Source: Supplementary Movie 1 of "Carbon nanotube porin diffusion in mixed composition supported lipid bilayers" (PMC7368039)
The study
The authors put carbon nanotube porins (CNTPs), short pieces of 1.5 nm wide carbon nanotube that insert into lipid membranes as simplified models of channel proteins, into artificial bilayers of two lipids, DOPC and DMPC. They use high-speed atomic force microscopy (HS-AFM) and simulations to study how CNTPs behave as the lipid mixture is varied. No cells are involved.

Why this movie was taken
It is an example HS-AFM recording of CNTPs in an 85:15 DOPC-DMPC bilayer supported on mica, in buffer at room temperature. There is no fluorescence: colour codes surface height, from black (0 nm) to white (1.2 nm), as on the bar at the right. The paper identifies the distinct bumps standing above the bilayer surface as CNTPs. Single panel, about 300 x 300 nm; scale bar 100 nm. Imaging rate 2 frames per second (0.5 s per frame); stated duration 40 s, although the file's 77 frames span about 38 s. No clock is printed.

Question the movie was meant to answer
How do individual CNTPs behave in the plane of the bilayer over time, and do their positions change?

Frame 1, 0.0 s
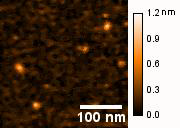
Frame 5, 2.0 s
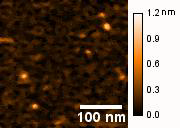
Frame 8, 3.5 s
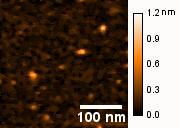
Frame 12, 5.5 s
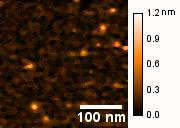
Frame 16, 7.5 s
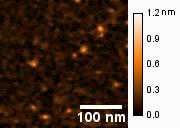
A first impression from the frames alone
Many weak bumps keep one fixed offset from a tall porin: probable double-tip ghosts, not extra porins. Frames (positions read by eye from the contact sheets): a weaker bump repeatedly lies about 25-30 nm right of and 43-45 nm above a taller porin, and the offset is nearly the same for different parents. Left-hand porin: 6.5, 11.5, 13.0, 15.0, 18.0, 19.5, 22.5, 23.5, 29.0, 34.5 and 36.5 s. Upper porin: 4.0, 5.0, 5.5, 7.5, 9.0, 13.5, 19.0, 32.5 and 36.5 s. Lowest porin: 0.0, 2.0, 4.0, 7.5, 9.5, 11.5, 18.0, 19.5, 20.5, 23.5, 27.0 and 33.5 s. The middle porin shows the same offset at 4.0, 8.5 and 10.5 s, so its ghost would be the faint bump beside the upper porin. The companions follow their parents as these wander. Established: a second, slightly shorter tip apex produces a fainter copy of each tall feature at one constant vector, with variable visibility. Inference: several objects the notes call porins (the one beyond the upper porin, the flickering 'pinned' bump above the lowest porin, the one creeping parallel to the left-hand porin) are probably copies. This would lower porin counts, distort neighbour distances and replace tilting as the explanation for much of the flicker. Real porin pairs would not share one orientation.

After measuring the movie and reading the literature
Most companion bumps look like double-tip ghosts
In this one movie, faint bumps beside carbon nanotube porins sit at one fixed offset from taller bumps and move with them, as expected if the microscope's probe had a second, weaker contact point, so they should not be counted as extra porins.

The cause cannot be proved here: no recording is known to have a swapped tip or rotated scan, and ghost heights do not follow parent heights as a rigid second apex predicts. What can be tested is whether the faint bumps behave as copies, and as a class they do.

If a probe has a second contact point, each porin should appear twice with one fixed separation. The averaged autocorrelation gives one compact side peak, 26 nm right and 45 nm up; it survives removal of everything stationary and is positive in 77 of 77 frames. Of 237 tall bumps, 109 have a detected companion at that vector, against 1-6% at rotated vectors; 128 have none detected. The middle porin is weak, with 4 of 19.

The strongest test is movement, passed by all three parents tested. The bump that seemed pinned above the lowest porin vanishes when that porin moves, and a bump appears at the shifted position. The spot predicted from the left porin is raised only while that porin is there. The bump beyond the upper porin shifts with it, in a search window fixed in the image. Real neighbours would not share one orientation in the laboratory frame.

Three of the four other recordings opened are informative and lack the peak, although synthetic copies of their bumps would show; the fourth cannot be tested. An electronic echo is less likely: two disturbance bands are not repeated 19 lines away and the ghost seems recorded slightly after its parent. However, the near-constant height ratio suits an echo. A soft or intermittent second contact is inference.

The consequences are narrower than claimed. Companions are 120 of 743 bumps above 0.15 nm but 9 of 273 above 0.35 nm. All nine tall ones lie beside the upper porin, six in frames 9-14, where a real porin may have been present. So the bump beyond the upper porin is mostly, but perhaps not always, a ghost. Tracking a ghost would mainly duplicate its parent's motion (inference). The claim that ghosts replace tilt as the source of flicker is unsupported, and the paper's tilt trace is from another composition.

The text, supplement and figures examined do not mention this. Double tips are well known: the nearest paper I opened calls them among the most frequent AFM artefacts. This is a useful correction for anyone re-analysing the movie, with no new biology.

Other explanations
Electronic or processing echo at fixed delay: 0.07. For: near-constant height ratio. Against: disturbance bands not echoed, lag asymmetry; only two bands, and they may not be equivalent to topography. Height tracking is also expected of an echo and is absent.
Real pairs or lipid-linked dimers as the general cause: 0.02. For: companions move with parents. Against: one lab-frame orientation and length, taller member always lower left, across moving parents.
Static or chance neighbours as the general cause: 0.02. Against: peak survives mean subtraction; the pinned site empties when its parent leaves. As a local addition in frames 9-14 beside the upper porin, a real neighbour remains plausible, about 0.4.
Noise, compression or eye bias: <0.01. Against: rotated vectors, 77 of 77 frames positive, S2 in the same format without a peak.

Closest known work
PMC9813222 (opened, passages read): differentiable blind tip reconstruction for HS-AFM, Sci Rep 2023. It calls the double-tip effect 'one of the most frequent artifacts in AFM measurements', from a damaged or contaminated tip, and deconvolves doubled synthetic images. Same: artefact class, duplication at one vector. Different: synthetic rigid molecule, not mobile porins. What is left as new is only that this published movie contains such copies; no new principle.
PMC4882144 (opened by keyword; no double-tip passage found): tip estimation algorithms.
PMC7496922 (listed only, a check, not opened): HS-AFM tip disrupting binding; a different effect.
PMC7368039: source paper, opened.

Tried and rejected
Rigid-truncation height law: not seen (11, 19). Ghost visibility shared between parents: not seen; upper-lowest rho -0.31, p 0.024, uncorrected for six pairs (28). Tip change: 0.107, 0.138, 0.139, 0.097 in successive 19-frame blocks, no onset (12). Left-porin automatic track failed at frame 17; waypoint-guided peaks were used instead (28). High co-movement values from a parent-centred window are discarded because that window forces correlation; only the fixed-window result is kept. Variance against previous/next parent had mixed signs by parent (11). Whole-image injection in S4 looked detectable (0.19) but bump-only injection was not, so S4 is dropped; S2, S5 and S6 were re-tested with bump-only injection (34).

